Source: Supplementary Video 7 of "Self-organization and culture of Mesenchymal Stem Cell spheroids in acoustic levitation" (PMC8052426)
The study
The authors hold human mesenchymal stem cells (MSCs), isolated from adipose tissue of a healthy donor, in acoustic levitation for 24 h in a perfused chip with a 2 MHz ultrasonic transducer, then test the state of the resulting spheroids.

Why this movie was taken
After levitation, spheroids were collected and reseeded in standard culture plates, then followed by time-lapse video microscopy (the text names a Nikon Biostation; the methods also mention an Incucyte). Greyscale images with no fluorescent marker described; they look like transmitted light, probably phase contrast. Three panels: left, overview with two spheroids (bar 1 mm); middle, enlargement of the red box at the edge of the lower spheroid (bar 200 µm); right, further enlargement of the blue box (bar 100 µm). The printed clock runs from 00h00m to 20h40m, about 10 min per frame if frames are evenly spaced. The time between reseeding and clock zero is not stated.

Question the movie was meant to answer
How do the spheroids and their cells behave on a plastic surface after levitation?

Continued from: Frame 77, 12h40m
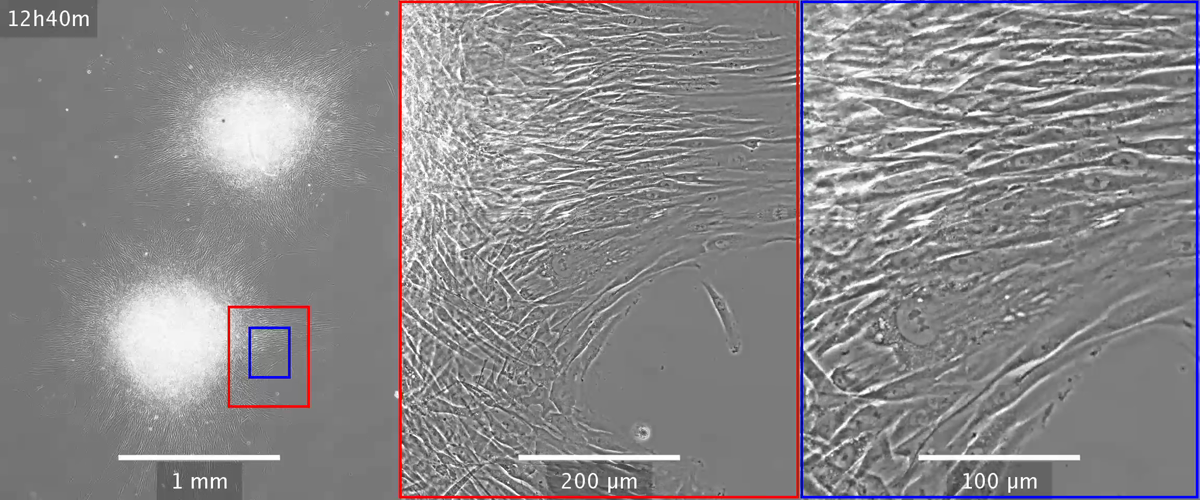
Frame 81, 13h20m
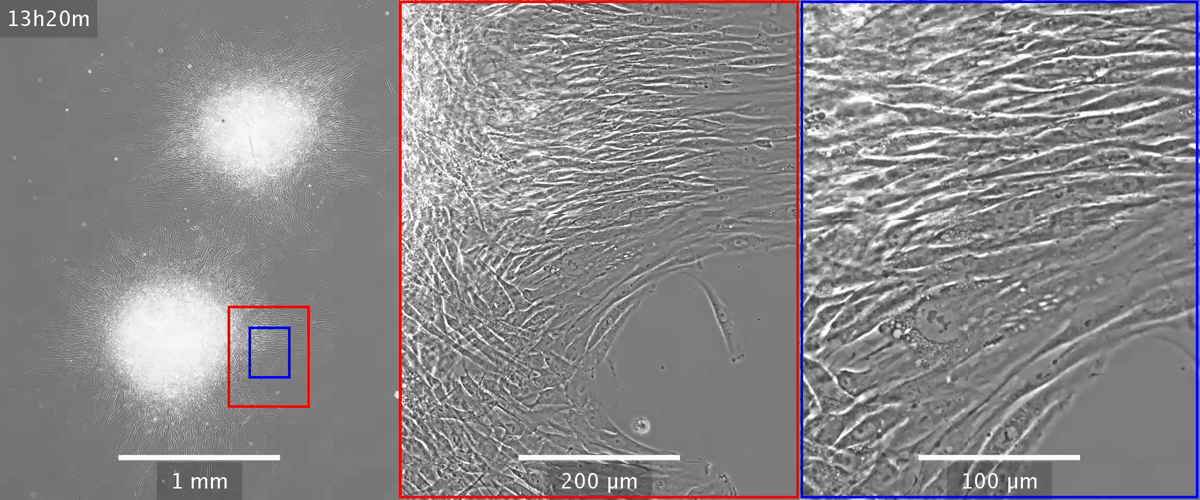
The MSC that seemed to be leaving now stalls and reaches back, so the escape I described at 12h40m is not complete. Its front gains only about 5–10 µm in 40 min, while from 13h00 its rear lengthens into a curved process that nearly or actually meets the arc again. Probably the front stays anchored while the rear protrudes along the plastic or along a retained fibre; polarity in a lone spindle is not fixed. The arc stays smooth. A ragged, dark-tipped protrusion at its wall end fades at 13h00 and is back roughly 15 µm away by 13h10, so the edge there keeps ruffling, while the bay wall below gains roughly 10–20 µm behind thin cytoplasm.

The deep flat cell creeps outward: its nucleus shifts by about 10 µm, mostly after 12h50, and its bright round bodies gather around it, densest on the core side. This perinuclear position favours vacuoles or lipid droplets inside the cell over surface blebs, and the cell still looks intact. I see no division, and both cores remain dense.

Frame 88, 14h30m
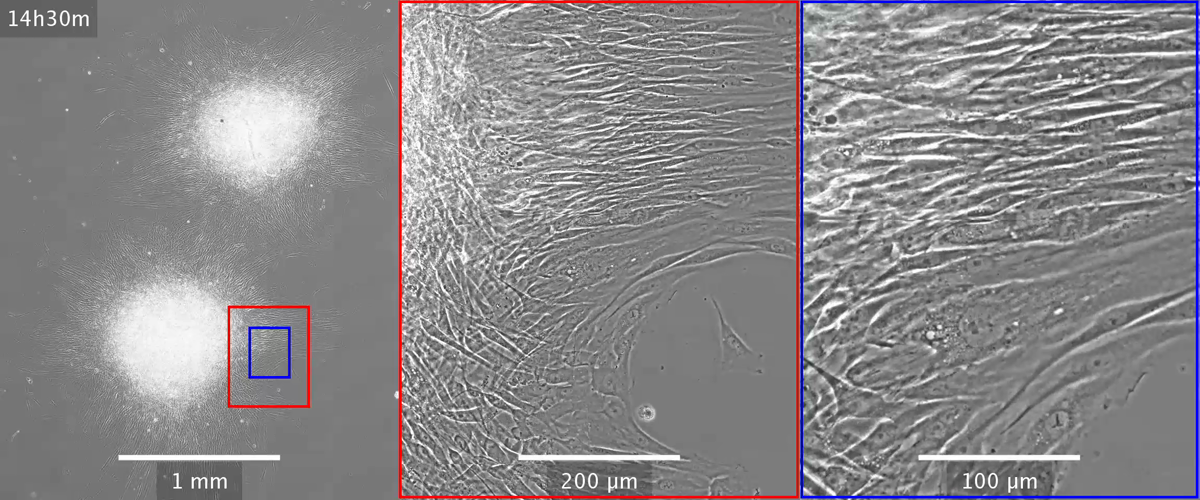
The MSC that had stalled now separates visibly from the sheet. Its rear end shortens away from the arc by roughly 40 µm, mostly gradually, leaving bare plastic between them, while its nucleus and front each move about 30 µm farther into the bay, close to 30 µm/h. The front also spreads sideways into a thin fan, roughly 45–50 µm wide by 14h00–14h30. This supports a front that grips and makes actin-driven protrusion while the rear lets go, probably under myosin tension, so the escape I called incomplete at 13h20m now appears real, though a fibre too thin to see could remain.

The sheet also advances. The lower bay wall gains about 15–30 µm, and a nucleus behind it appears to shift outward by a similar distance, so cell bodies follow the edge. From 13h40 a wall cell pushes out a thin, ragged lamella with dark ruffles at its rim; the rim keeps moving outward to 14h30, so this protrusion holds.

The deep flat cell's nucleus moves about 20 µm outward by 14h00, with its bright bodies following on the core side, further favouring intracellular vacuoles or droplets. I see no division, and both cores remain dense.

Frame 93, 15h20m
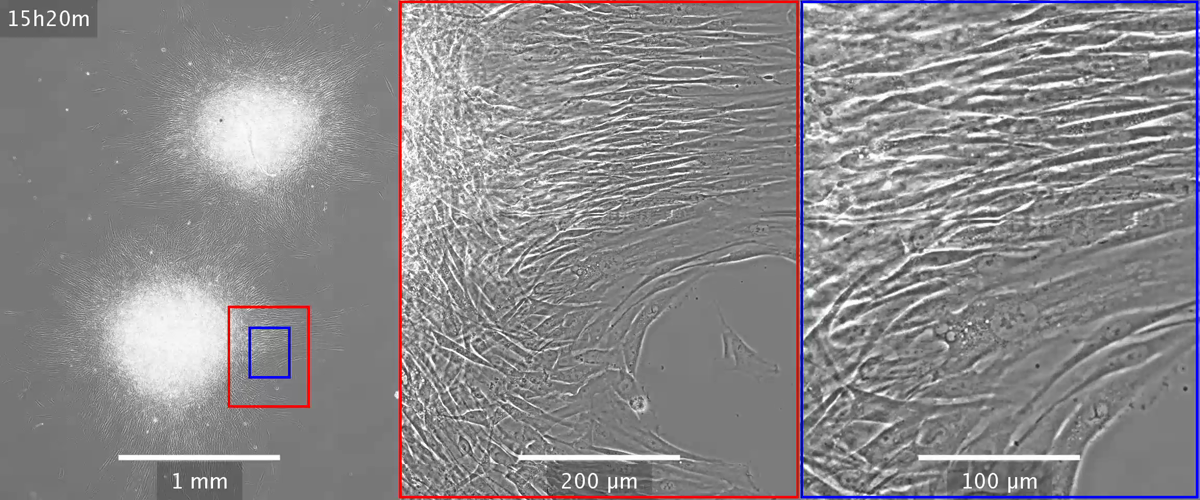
The MSC that left the sheet now migrates independently, redrawing its shape as it goes. Its leading fan spreads into a broad, angular front with several points, reaching roughly 20 µm farther into the bay, while its pointed rear draws in slightly. Probably, several front adhesions now share the grip as myosin tension pulls the rear after them; it need not pull on neighbours to move.

The sheet advances at a similar rate. The bay wall gains about 15–25 µm behind the dark-rimmed ragged lamella, which stays ahead of the wall cell that made it. A nucleus behind it shifts outward by about 20 µm, so cell bodies follow the edge. Lower down, the round body that drifted in at 09h40 touches the wall at 14h40, having shifted about 25 µm in the preceding 40 min as the wall came to meet it, and then stays as cytoplasm reaches it. Capture by contact is likelier than active migration, but the contact holds.

The deep flat cell's bright bodies shift about 15 µm outward, still clustered. In the stream, a rounded, vesicle-like outline stands out at 15h00 and fades by 15h20, too briefly to identify. I see no division; both cores remain dense.

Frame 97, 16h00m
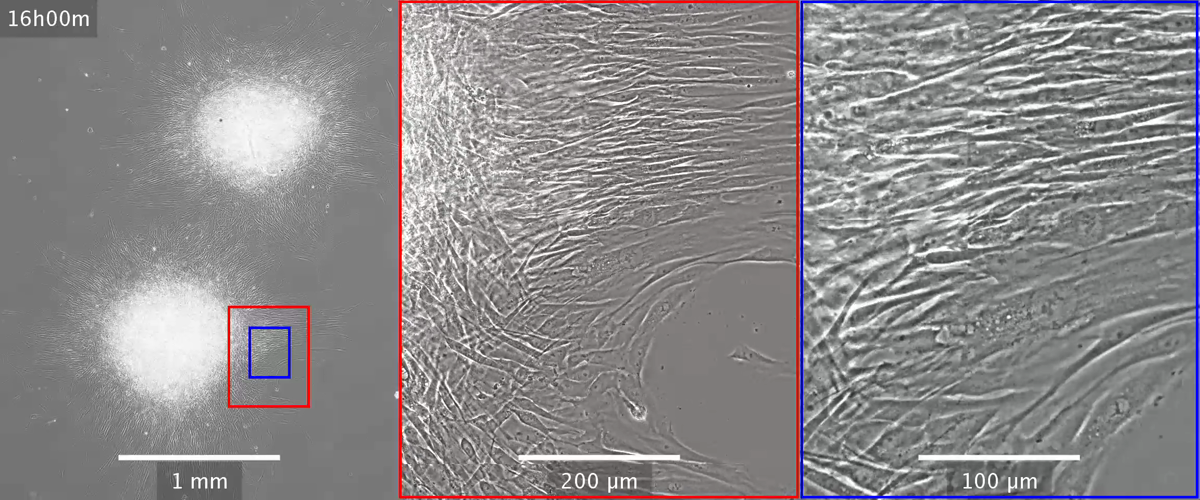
The free MSC abruptly releases the end that pointed back toward the sheet, changing from a broad triangle into a low spindle. Its shape changes only modestly until 15h40, then between 15h40 and 15h50 the tip nearest the arc pulls in by roughly 50 µm, while the corners of the angular front stay nearly in place. Such a fast change fits adhesions or a retained fibre giving way under myosin tension, and the cell is now clearly apart. The spindle lies more nearly along the line between its two remaining ends, so which one leads is open.

The sheet slows: the bay wall gains only about 5–10 µm. The round body captured lower down is drawn into a comma shape continuous with the margin, so it is probably a living cell beginning to spread there, not trapped debris. In the stream, the opposite occurs: a small, dark, lens-shaped body rounds into a bright sphere about 11 µm wide at 15h30–15h40 and travels outward. It is small for a rounded MSC and gives no daughters, so a shed fragment or dying cell is likelier than mitosis.

In the deep flat cell, a large rounded outline with dark inclusions, probably its nucleus, moves outward by about 20 µm, the bright bodies staying close on the core side. I see no division; both cores remain dense.

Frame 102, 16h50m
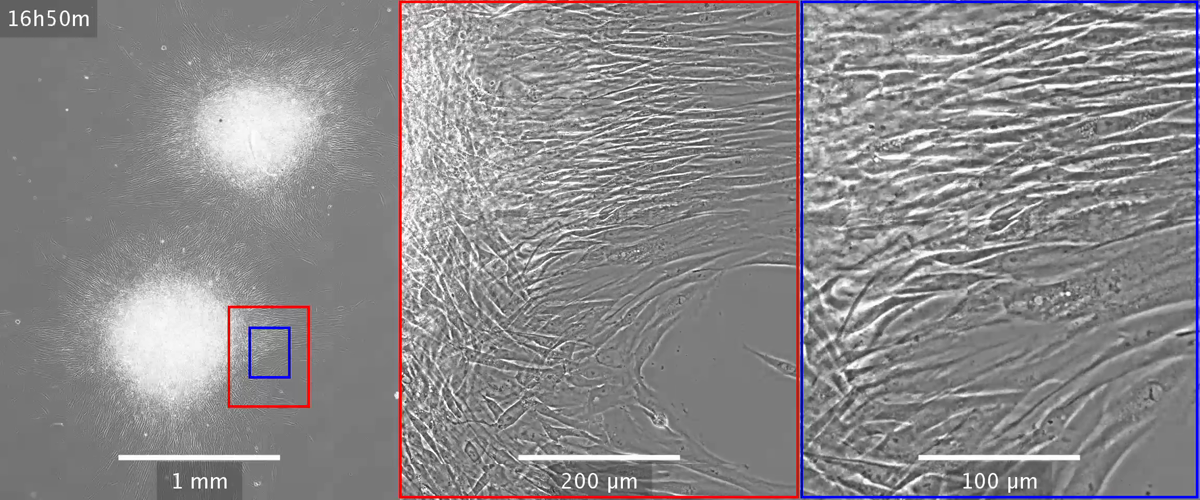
An MSC divides inside the stream, the first clear mitosis I have seen in this movie, so emigrated cells can cycle as well as migrate. A spindle-shaped cell swells into an oval by 16h10, then is a sphere roughly 25 µm wide at 16h20, with a dark bar across it that is probably the metaphase plate or early anaphase. By 16h30 there are two daughters, their surfaces blebbing, as often happens when the cortex contracts during cytokinesis. They flatten at 16h40 and blend among their neighbours by 16h50. The bar lies across the stream and the daughters part along it, so the spindle probably followed the cell's former long axis.

The deep flat cell speeds up: its bright bodies move outward by roughly 35–40 µm and its rear draws in. The free MSC's rear pulls in by about 30 µm by 16h10, then re-extends a little and stays fixed from 16h40, while most of its body lies farther out, suggesting that its outer end leads and the rear has regripped. Lower on the wall, the captured round cell shifts about 25 µm outward. Both cores stay dense.

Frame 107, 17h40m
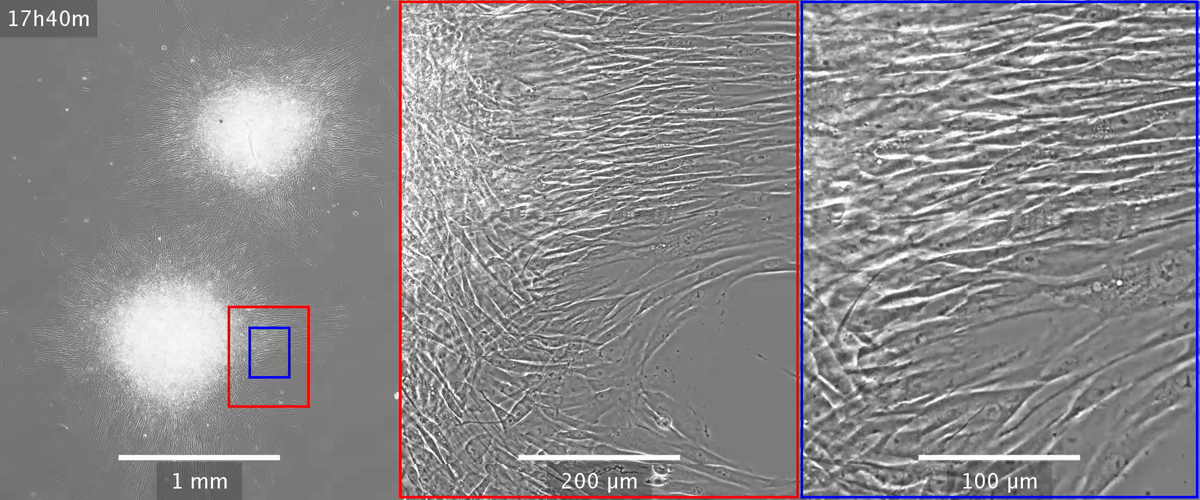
A second MSC divides, this time in the cells along the bay's lower side. A flat cell thickens at 17h20, is a bright-rimmed sphere nearly 30 µm wide at 17h30, and is two rounded daughters in contact at 17h40. Two divisions within about an hour, in separate places, show that cycling is not confined to one cell, though they give no rate.

The free MSC crawls on with its rear anchored. From 16h50 to 17h20 the rear tip does not move, while the nucleus passes out of the enlarged field and the tail between them thins to a fibre. By 17h40 the tail has snapped in by about 50 µm, leaving a dark scrap on the plastic where the rear had been. This fits strong rear adhesion, a stretched tail, then sudden release under myosin tension; in other migrating cells, retraction fibres finally break and leave membrane behind (PMC10718147).

The deep flat cell moves roughly 30 µm outward with its bright bodies, while its rear narrows by 17h10 and is then drawn in among neighbouring spindles. That the bodies travel with it again points to intracellular vacuoles or droplets. The sheet advances only modestly, by about 10–15 µm along the arc, and the captured round cell, now between two thin processes along the wall, barely moves. Both cores remain dense.

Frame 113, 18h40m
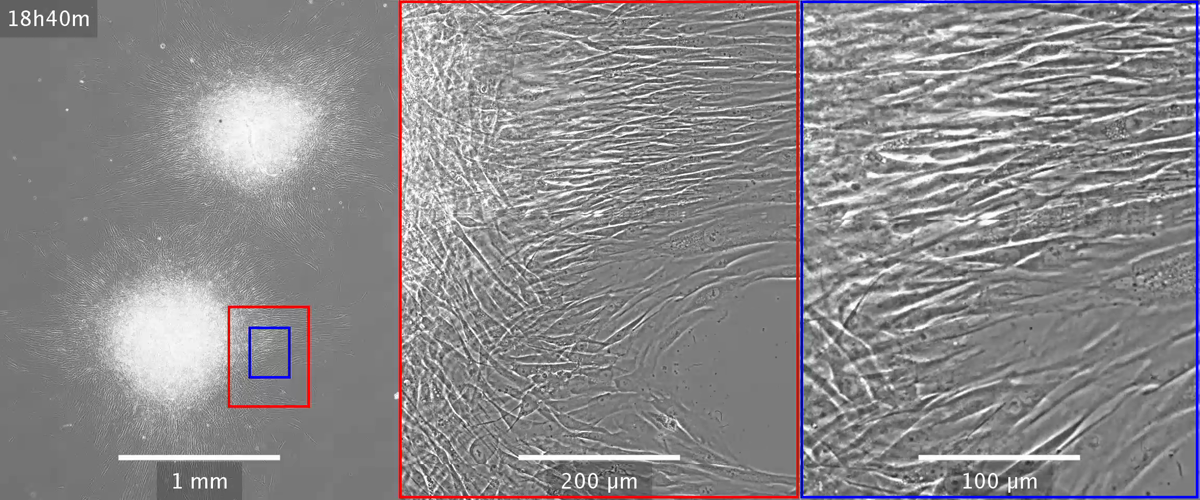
The deep flat MSC keeps migrating outward while the sheet closes on the bay behind it. Its nucleus and granular bodies shift another 30 µm, about the pace of the last interval, but the bodies shrink from a few bright spheres to a finer-grained cluster by 18h20. Since they travel with the cell, these are probably vacuoles or lipid droplets fragmenting or being consumed, although a change in focus could also dim them. Thin cytoplasm and slender spindles occupy the ground it left, so it opens no gap.

The two daughters on the bay's lower side lose their bright rims at 17h50–18h00 and flatten among their neighbours by about 18h20, so the cells regain adhesion within roughly half an hour of dividing. The free MSC's last tail end leaves view by about 18h00.

The arc gains roughly 10–20 µm, with its cells still slanting toward free plastic. At the stream's lower edge, one spindle draws an end into a bright knob at 18h00, then thins again from 18h10, consistent with brief contraction and respreading. A row of small round bodies beside another stream spindle persists as neighbours rearrange, so they are probably attached to or inside that cell. The captured round cell on the wall moves only about 5–10 µm. I see no new division; both cores remain dense.

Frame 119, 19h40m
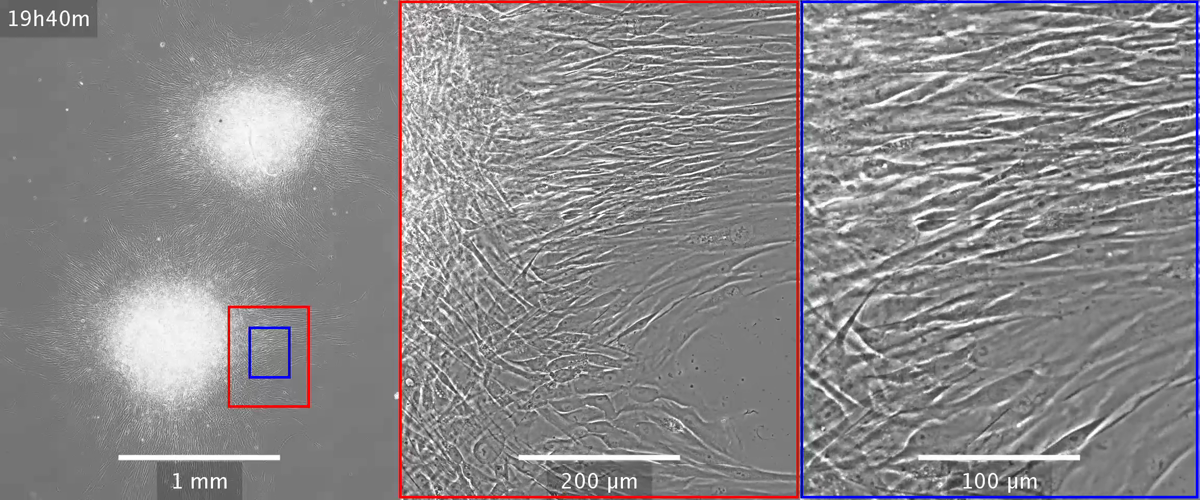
The deep flat MSC keeps migrating outward through its neighbours, led by its nucleus with the granular bodies trailing behind. Its nucleus moves about 33 µm in the hour, carrying the granules beyond the closest view by about 19h20, and at 19h40 the same cell lies farther out in the wider view. The nucleus is round, with dark nucleoli, and close to 28 µm across, clearly larger than its neighbours'. A second granular cell in the stream shifts roughly 15 µm outward, its granules drawing closer together, so granule-bearing cells still move with the sheet.

Nearby, one stream spindle develops a blunt, refractile rear that creeps outward by 5–10 µm, consistent with slow release of rear adhesions under myosin tension. The spindle with attached small bodies loses its bright outline as it probably flattens, while the bodies stay.

The bay margin gains roughly 10–25 µm, with slanted spindles close behind. The round cell captured at the wall is still there at 19h40: its bright, granular body sits within a spindle-shaped outline along the margin and creeps about 8 µm. It has probably attached and partly spread while its centre stays thick, although it could instead be riding on a spindle beneath. I see no division, and both cores remain dense.

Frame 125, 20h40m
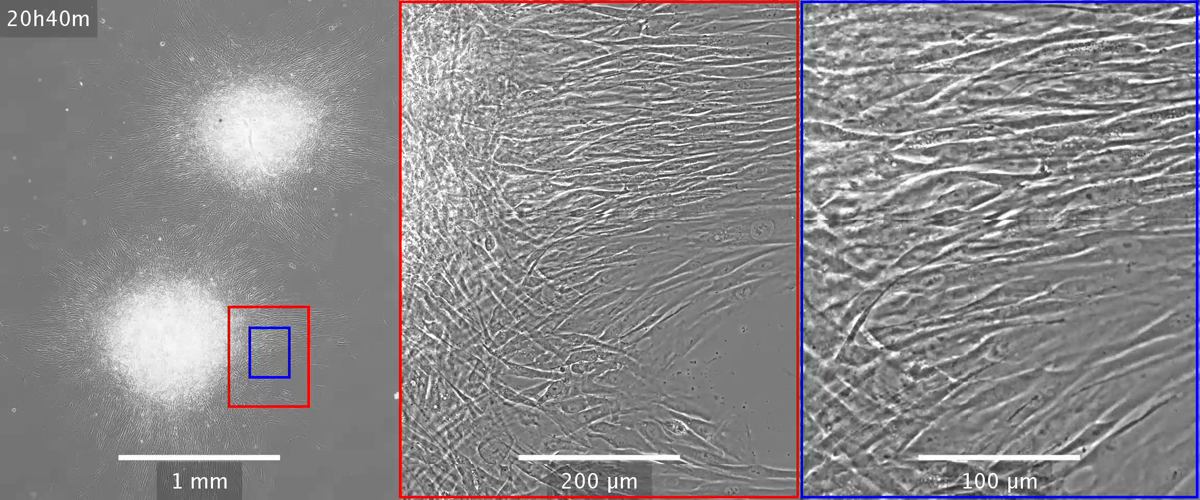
The MSCs are still migrating outward at the film's end, and those in the stream now crawl past one another rather than moving as a fixed block. From 20h10 a spindle shows a ragged, refractile tip that advances about 10 µm among its neighbours while its body draws into a long, gently curved strand, probably actin protrusion in front with myosin tension behind.

The granular stream cell moves roughly 15 µm outward and its granules string out along its length, as expected if organelles follow an elongating cell. Farther out, the deep flat cell advances another 26 µm or so, its large, round nucleus still ahead of the granular cluster. The captured round cell stays attached along the wall, its centre still thick.

The bay margin gains roughly 10–20 µm but leaves the bay open. I see no further division. Both cores persist, though they are less uniformly bright than at the start. Over 20h40, then, cells keep adhering and migrating after levitation, and two clear mitoses show that some cycle without measuring proliferation.

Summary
Adipose-derived MSCs leave their aggregates when traction on plastic overcomes cohesion, probably through actin-driven protrusion, integrin adhesion and myosin contraction. At 00h00m, radial streams already surround both spheroids. The lower one's leading stream advances at about 20 µm/h and leaves the enlarged field by 04h20m. Neighbouring cells then spread sideways, closing the corner between stream and bay wall by 07h50m. The bay wall advances at roughly 13–15 µm/h overall, patchily, through protrusions that hold or fail, behind a mostly smooth arc. One corner MSC probes the bay from about 10h50m, pulls its body out at 12h10m–12h30m, stalls, is clear of the sheet by 14h30m, then crawls off with its rear anchored until the tail snaps at about 17h40m. A round cell drifts into the bay at 09h40m, is captured by the wall at 14h40m and stays there, apparently spreading. Two cells divide, at 16h10m–16h50m in the stream and at 17h20m–18h20m on the bay's lower side. By 20h40m about four-fifths of the bay visible at 06h40m is covered, and the halos have widened by roughly 100–225 µm depending on direction. Both cores persist, but their brightest area shrinks by about 14% and 23% while the background stays constant; a global exposure change is therefore unlikely, and slight thinning as cells leave fits better.

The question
Partly answered. After levitation, both spheroids are attached to plastic and surrounded by outgrowing cells, as the overview shows from 00h00m to 20h40m. The enlargements show that emigrated MSCs adhere, elongate, align and migrate collectively (00h00m, 07h50m, 16h00m, 20h40m), and that one can move alone (12h30m–17h40m). The divisions at 16h20m–16h30m and 17h30m–17h40m show that cells can cycle, but two events give no rate. Initial attachment preceded filming. Only one margin of one spheroid is resolved, and there is no non-levitated control, viability marker or differentiation assay. The movie therefore cannot show that levitation left the cells unchanged, or that they remain stem cells.

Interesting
First, stream MSCs stay parallel while cells nearer the core, beside the bay, overlap in a criss-cross mesh, clearest at 16h00m and 20h40m. Flows from different parts of the spheroid may meet there, or matrix may guide them. The pattern is clear, the cause uncertain; confocal imaging of actin and fibronectin with tracked nuclei would test it.

Second, the bay keeps a smooth concave margin as it fills, suggesting contractile tension between anchored ends plus crawling. I am moderately confident. Live actin and myosin imaging, traction microscopy, laser cuts of the arc, and separate myosin and Arp2/3 inhibition would separate these.

Third, a large, flat, granular MSC with a nucleus about 28 µm across changes pace: it creeps at about 9 µm/h until 13h20m, then moves at about 35 µm/h from 15h20m to the end, its granules trailing behind the nucleus. They are probably intracellular; lipid, lysosomes or stress vacuoles are guesses, as is a polyploid or senescence-like state. In other work, long three-dimensional bioreactor culture flattened marrow MSCs and raised senescence-associated β-galactosidase (PMC13540277), but one cell here cannot show that levitation did so. DNA, BODIPY, LysoTracker and senescence-associated β-galactosidase staining after tracking, compared with non-levitated spheroids, would distinguish these.

